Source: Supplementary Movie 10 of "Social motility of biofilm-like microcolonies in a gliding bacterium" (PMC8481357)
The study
The authors grow the rod-shaped soil bacterium Flavobacterium johnsoniae, whose single cells glide on surfaces without flagella or pili, in 2 µl drops under fluorinated oil on glass. They film the cells and the multicellular clusters they form, which they call microcolonies, and test mutants, an inhibitor and computer simulations.

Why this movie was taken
It is a close view of microcolonies at the glass surface, about 12 h after starting the culture. The strain is fjoh_0352, a transposon mutant in a homolog of wzz, predicted to act in making the O-antigen of lipopolysaccharide. Single bright-field view, 60× magnification, no fluorescent marker; the focal plane was set on the glass. The paper calls cells at the bottom of a microcolony, on the glass, base cells. The stated timing is inconsistent (2.5× accelerated, but also 1 s of video = 2.5 min), so real time is unsure. No clock or scale bar is visible in the first and last frames; the paper gives an average single-cell size of 6.7 µm.

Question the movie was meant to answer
How do the microcolonies, and the cells at their base, behave on the glass over time?

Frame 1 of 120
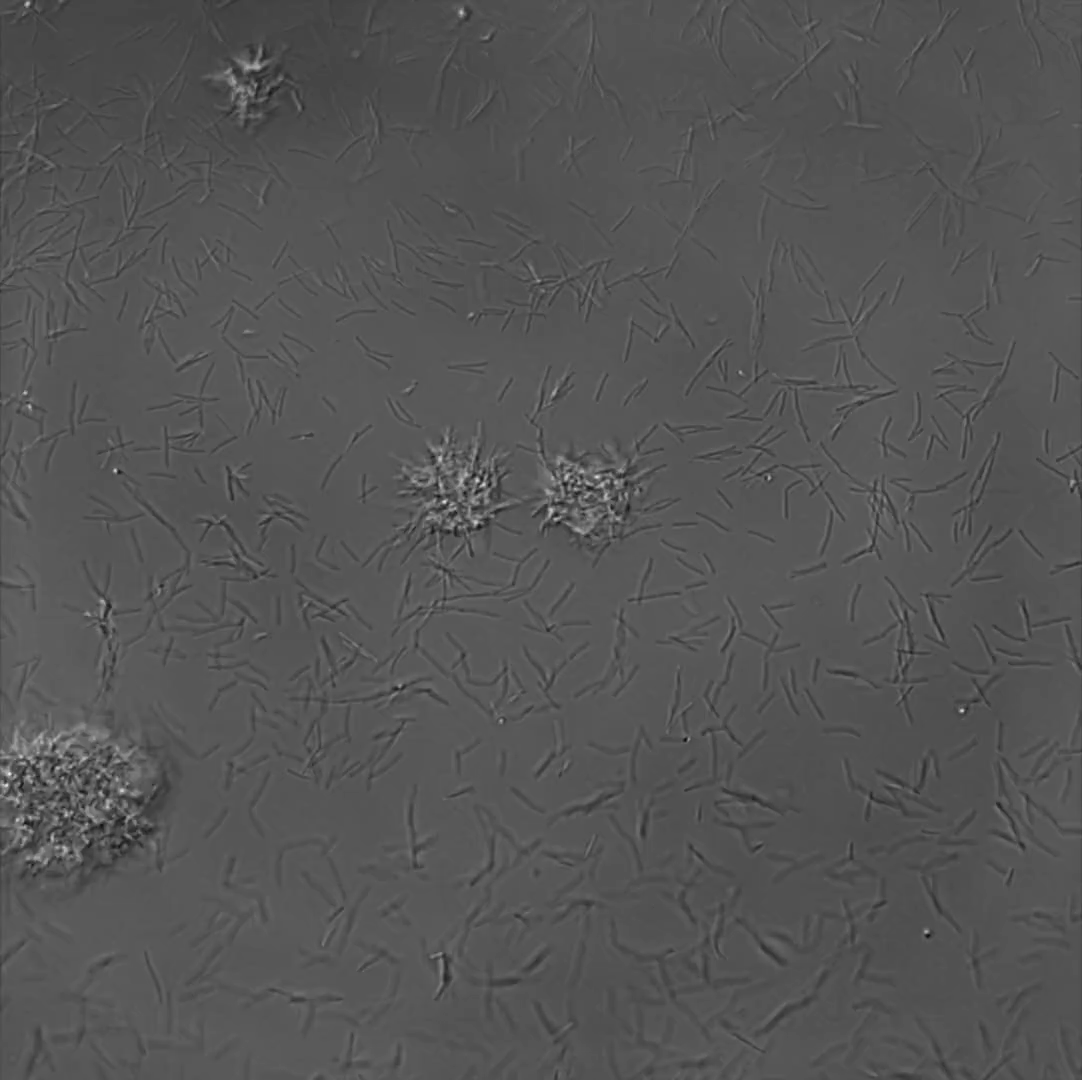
Flavobacterium johnsoniae glides by moving adhesins, chiefly SprB, along its surface. From other work, the GldL–GldM motor in the inner membrane, driven by the proton gradient, moves these adhesins along a helical path at the cell surface, and the type IX secretion system exports them (PMC8986121). An adhesin that grips glass pushes its own cell forward; one that grips a neighbour could push or pull that neighbour instead. This mutant lacks a Wzz homolog, predicted to set O-antigen chain length, so its lipopolysaccharide coat, and with it how cells stick to glass and each other, is probably altered. The movie asks how whole microcolonies, and the base cells under them, behave on the glass.

About 12 h into culture, the population is split between two states. Many rods lie separately on the glass, some in end-to-end pairs that may be dividing or newly divided, with no shared alignment. Others have joined four compact microcolonies: a small one, two neighbours three to four cell lengths across, and a larger one cut off by the field edge. Rods project outward around the smaller clusters, their outer ends free, perhaps touching the glass. A strand of rods lying along one another points at the larger cluster and ends just short of its rim, so a third, linear arrangement exists too. The larger cluster's blurred rim suggests cells above the focal plane. One frame cannot show which cells are moving.

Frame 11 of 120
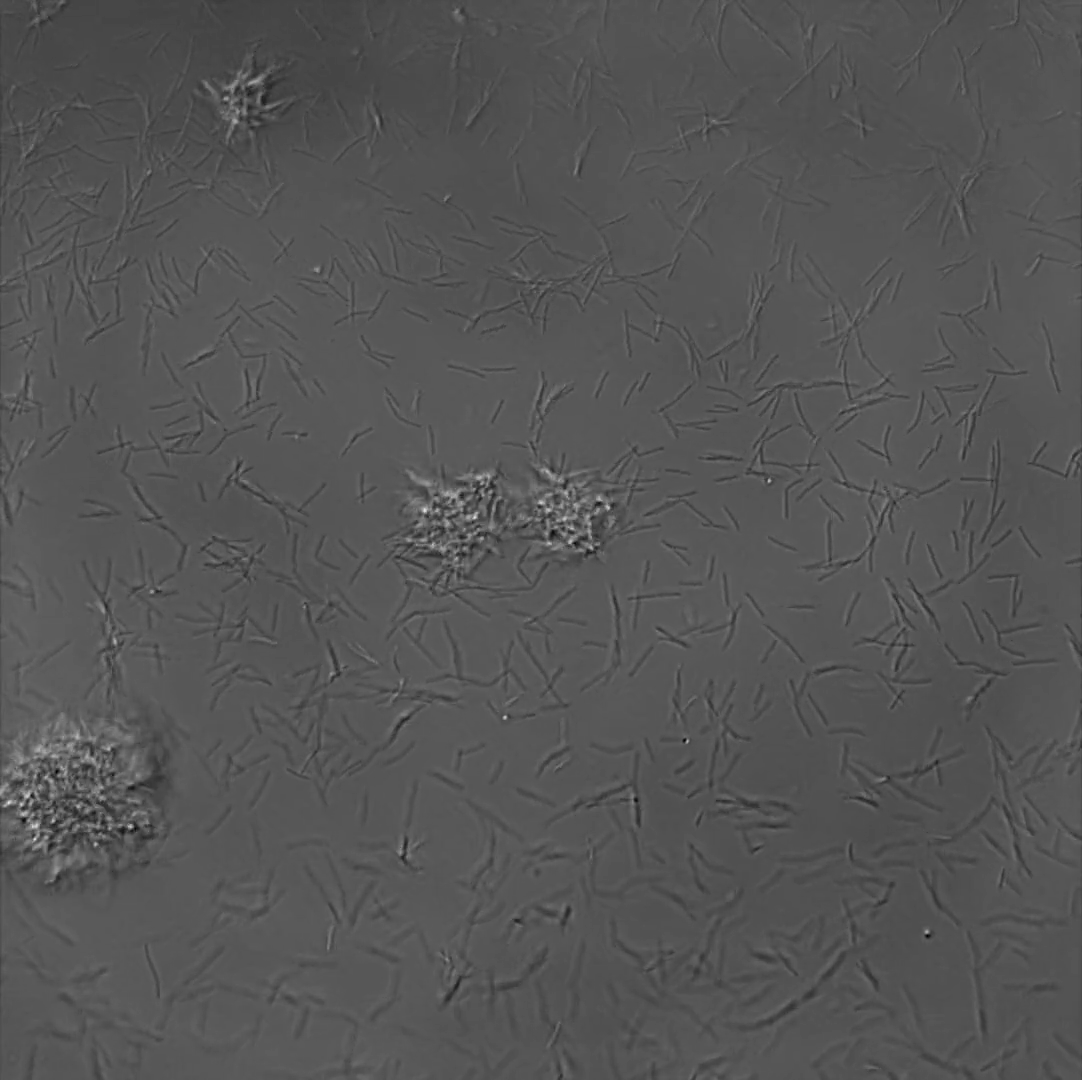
The microcolonies are crawling over the glass. The two neighbours each shift by about one cell length and narrow the gap between them, but not in step: the right-hand one moves first, and the left-hand one stays nearly still before shifting late in the interval. The small cluster also shifts by about half a cell length, while the largest stays in place as its rim and internal packing change. Stage drift or flow in the drop would carry everything together, yet some single rods nearby hold position while others reorient or relocate, so each cluster is probably driven by its own cells.

Base cells gripping the glass through SprB could supply that force. Rods pointing in many directions would largely cancel one another's pull, so a cluster would move when one side wins, which could explain the stop-start timing. Cells spanning the gap might also draw the pair together, but the individual base cells cannot be resolved well enough to tell. The projecting rods rearrange as the clusters move, so the clusters are not rigid bodies. The strand beside the largest cluster now splays its near end toward the blurred rim, close enough to touch cells there.

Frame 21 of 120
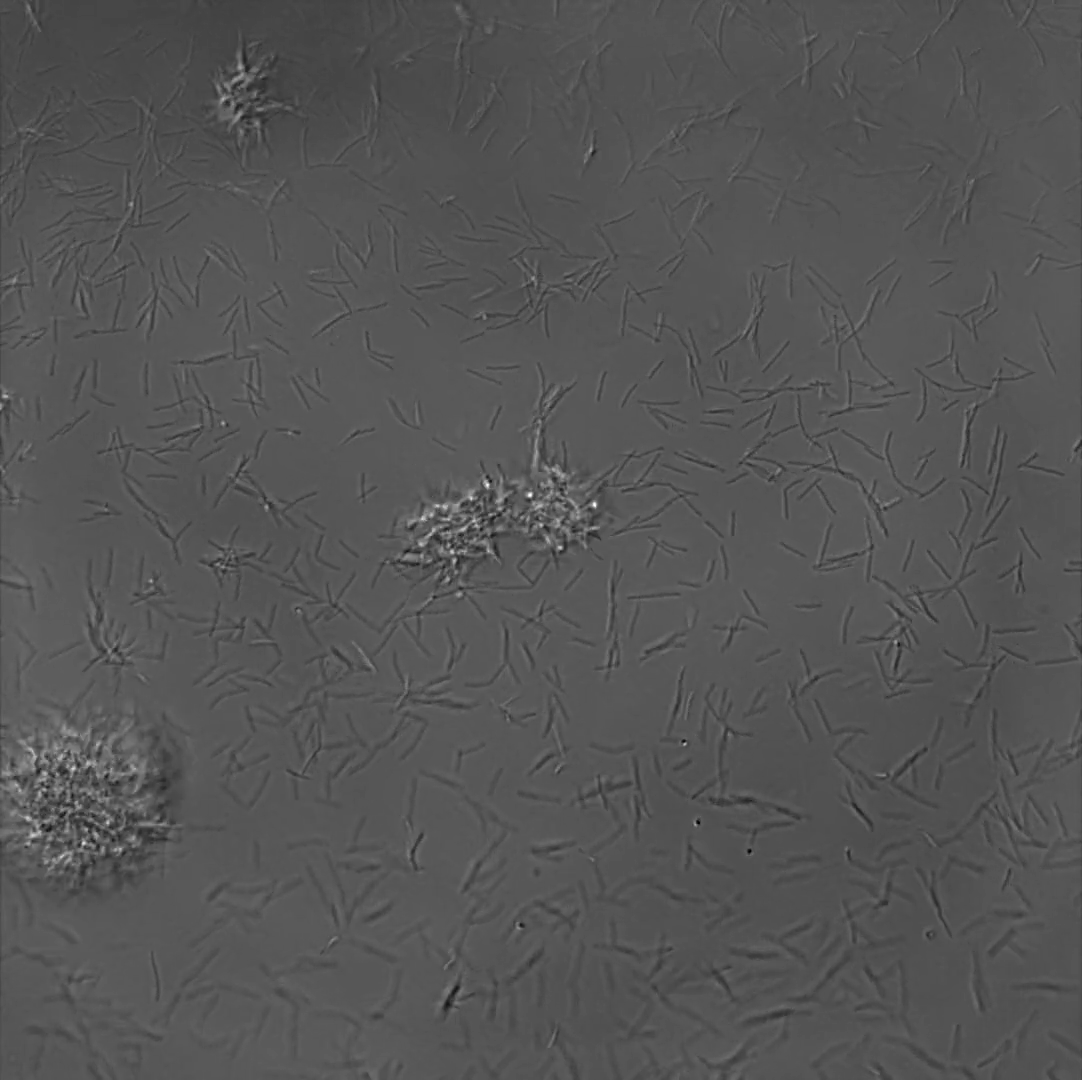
The two neighbouring microcolonies are joining. The gap between them closes progressively until cells bridge it along their facing sides, and the right-hand cluster shifts a fraction of a cell length toward its partner. The left-hand one draws out along the line joining them instead of staying round. Such stretching would fit bridging cells pulling on their neighbours while base cells elsewhere keep their grip on the glass, but separate crawling by each cluster could also bring them together. Both halves remain distinct, so their cells have not yet mixed much.

A strand of rods also now runs into the right-hand cluster's upper edge, perhaps as recruits or as a tether. Near the largest cluster, another loose strand does the opposite: its rods lose their link to that cluster and gather into a fan with free ends. Contacts are therefore reversible, probably because adhesins bind and release. The largest cluster reshuffles its rim but barely moves, perhaps because its many base cells pull in opposing directions.

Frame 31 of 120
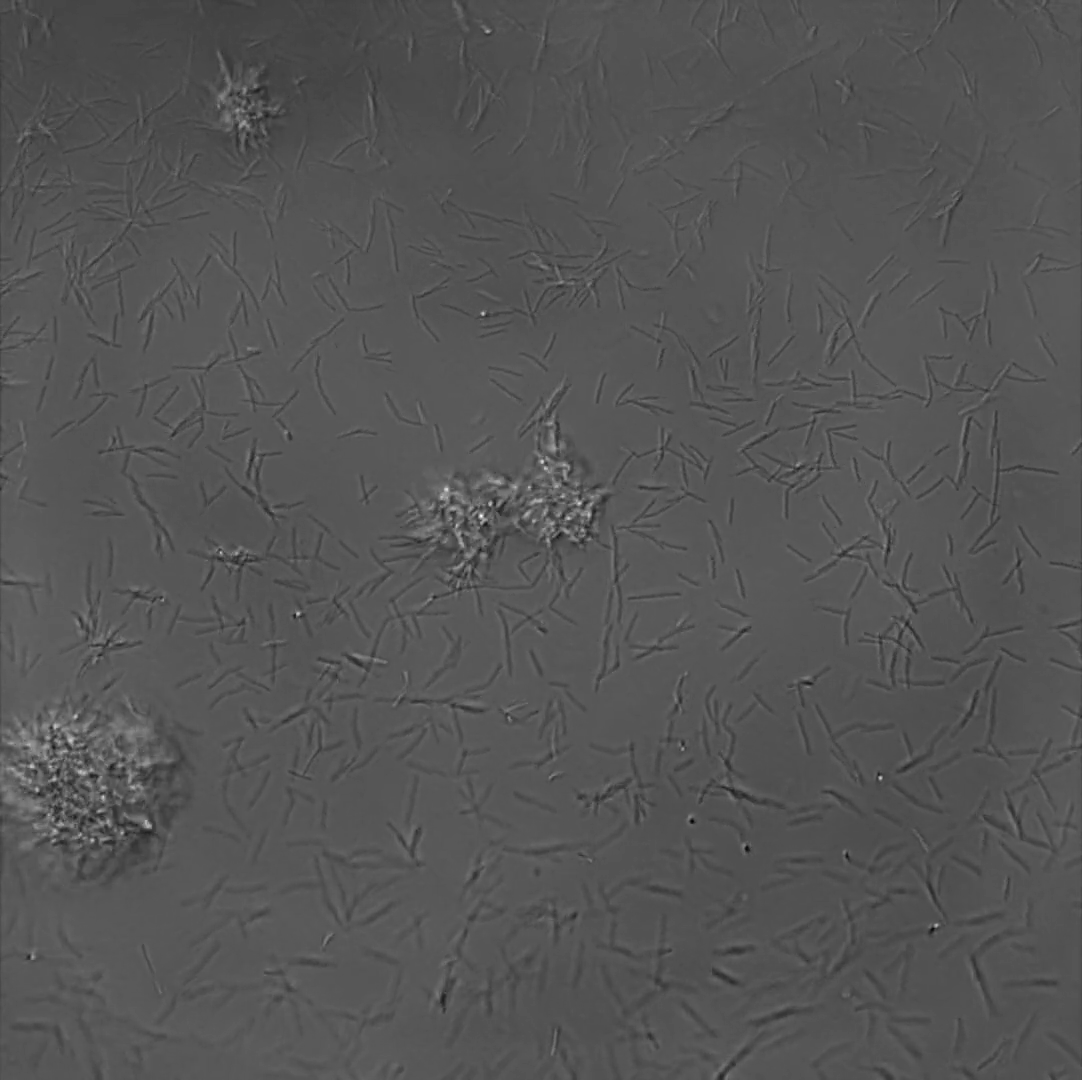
The joined microcolonies are reshaping as one connected aggregate. The left-hand cluster, drawn out earlier, stays long for the first few frames, then pulls in its outer end by more than half a cell length and becomes more compact, while the bridge to its partner holds. Base cells at that end probably lost their grip on the glass, letting cell–cell adhesion and pulling toward the bridge gather them in. Surface-tension-like rounding alone seems less likely, because the pair keeps a waist.

The strand on the right-hand cluster shortens somewhat and thickens where it meets the cluster. This favours recruitment over a passive tether, although cluster cells moving out along the strand would look similar.

The largest microcolony also creeps about half a cell length toward the loose fan beside it, its rear edge moving further than its front. The fan's rods reach toward it midway, then spread again into a small star, without clearly joining. Contact between them is therefore still tentative, and whether the fan pulled on the cluster cannot be seen.

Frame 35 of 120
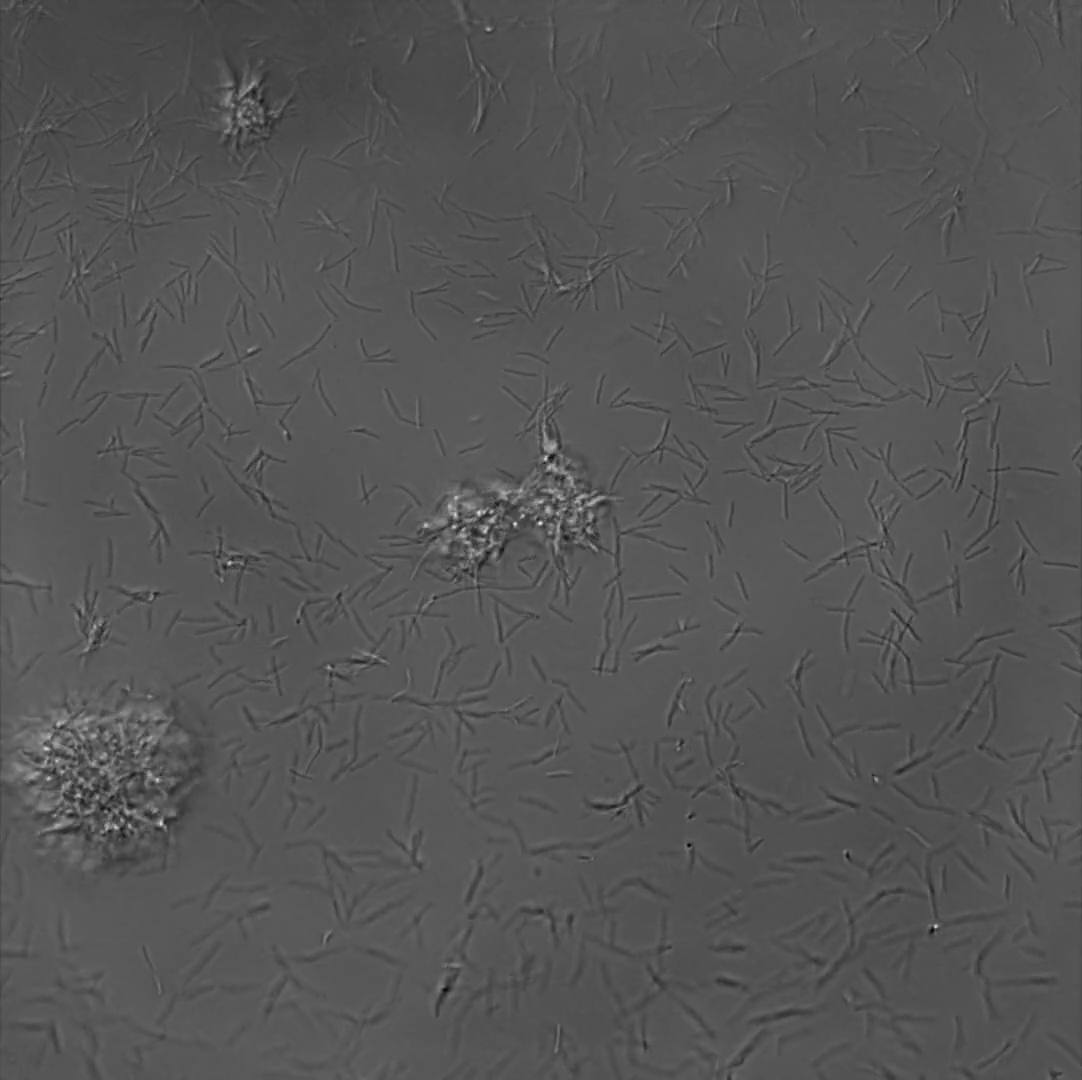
The largest microcolony is crawling as a unit. It moves a little under half a cell length into the field, bringing more of its formerly cut-off side into view. Nearby single rods, including a V-shaped pair, hold position, so drift does not explain this. The texture of its base changes from frame to frame, as expected if base cells keep reorienting and swapping grips on the glass, leaving a small net force. It moves past the fan rather than toward it, which weakens the idea that the fan was pulling it.

The fan's two groups of rods draw together into one compact tuft, briefly linked to a small neighbouring group before that link opens. Adhesins pulling on neighbouring cells probably gather the rods, although independent gliding could do the same.

In the joined pair, the left half keeps rounding up and withdraws its lower projection, while the waist persists. The strand on the right half narrows at its base, perhaps as cells enter the cluster, though detachment or rotation out of focus is also possible.

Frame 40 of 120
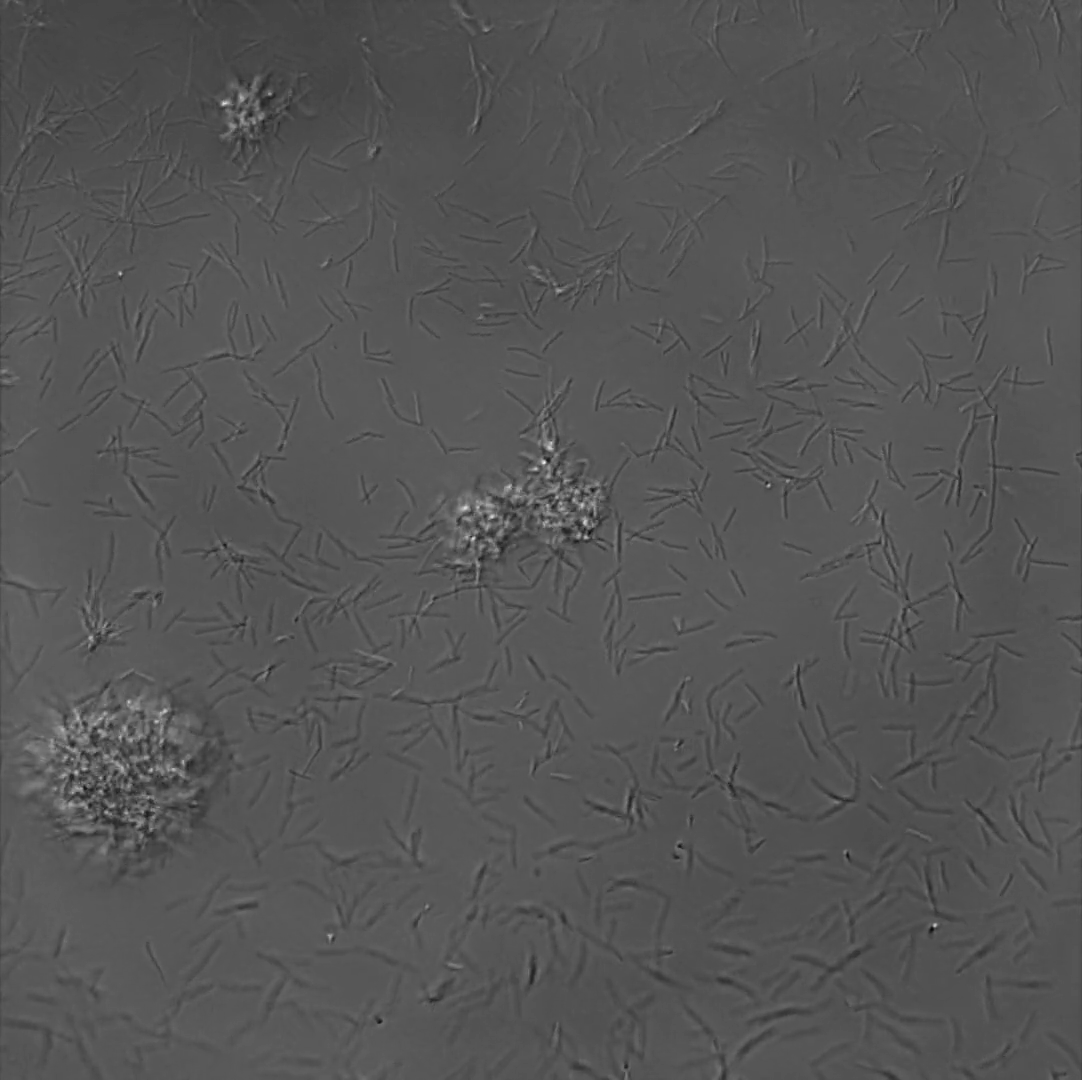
The largest microcolony keeps crawling in the same direction, by about half a cell length, and its formerly cut-off side now lies fully inside the field. Its leading and trailing edges advance together, so it is translocating rather than spreading or growing, while the V-shaped rods nearby stay put. Persistence in one direction suggests that the imbalance among its base cells outlasts individual grip changes, which still reshuffle the base texture. Rods splay outward from the trailing rim, perhaps dragged as their contacts with glass give way.

The joined pair continues to compact: the left half gradually draws its outer end toward the bridge, and the right half also becomes rounder, yet the waist remains. Cell–cell cohesion is probably gathering each half faster than cells mix between them. The strand stays attached to the right half, so detachment now looks less likely.

The tuft reopens into a star, its rods joined centrally with outer ends free. The small microcolony loses its upward spikes, through retraction or tilting out of focus.

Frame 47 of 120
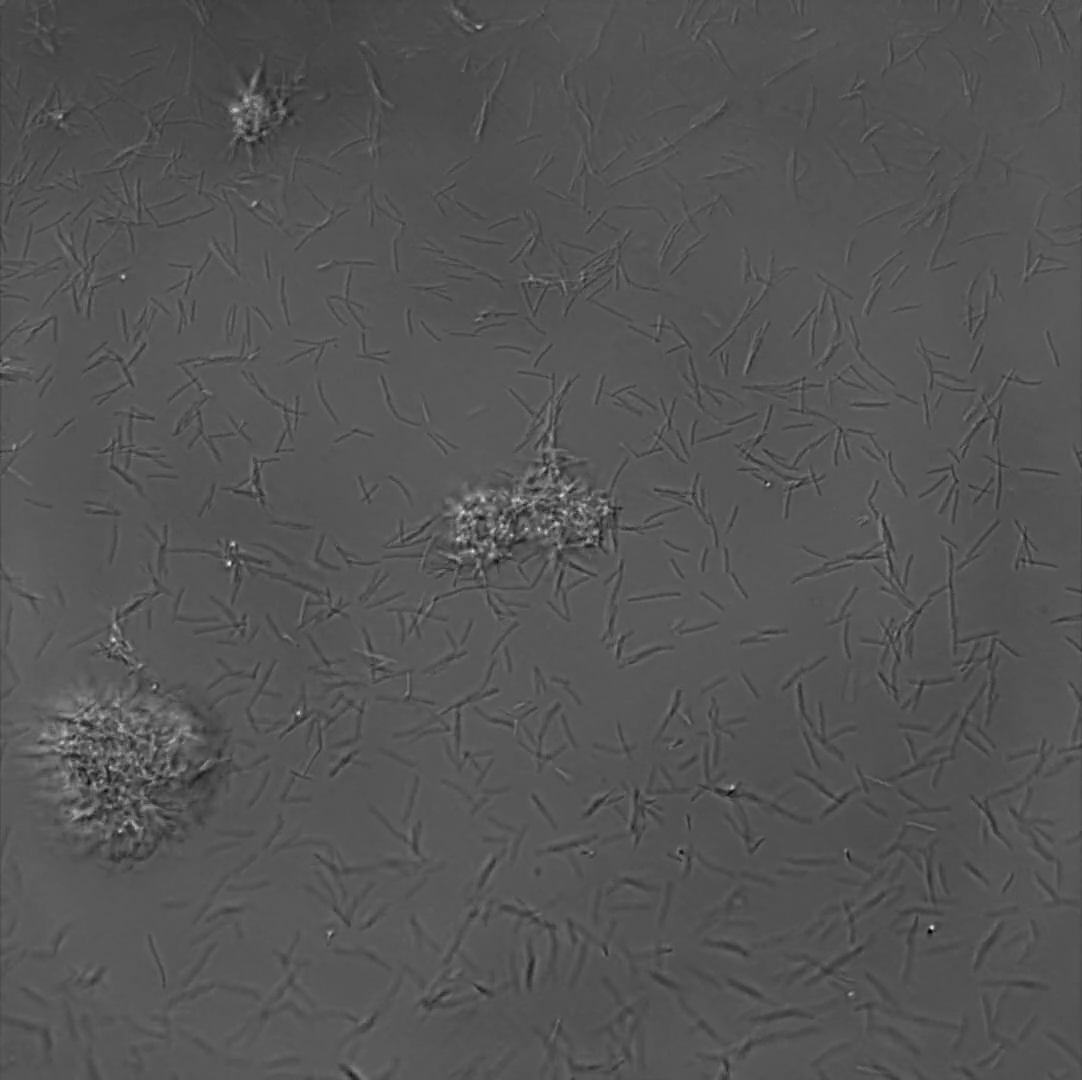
The loose star beside the largest microcolony is turning into a bridge to it. Its rods first draw together, then string out toward the cluster late in the interval, until the chain's tip reaches the blurred rim, while its far end stays linked to neighbouring rods. Gliding along one another through SprB could extend such a chain, though rods crawling separately over glass and keeping contact would look similar. The tip may only overlap the rim, so adhesion is not yet shown. The cluster itself has nearly stopped, so it did not close the gap; its base cells are probably pulling in balanced directions again, as their texture still reshuffles.

The joined pair is now merging more fully: cells fill the upper side of the waist, leaving mainly a lower notch, so the two halves are no longer as separate as before. The strand remains attached. The small microcolony again projects upward spikes, so their earlier loss was reversible.

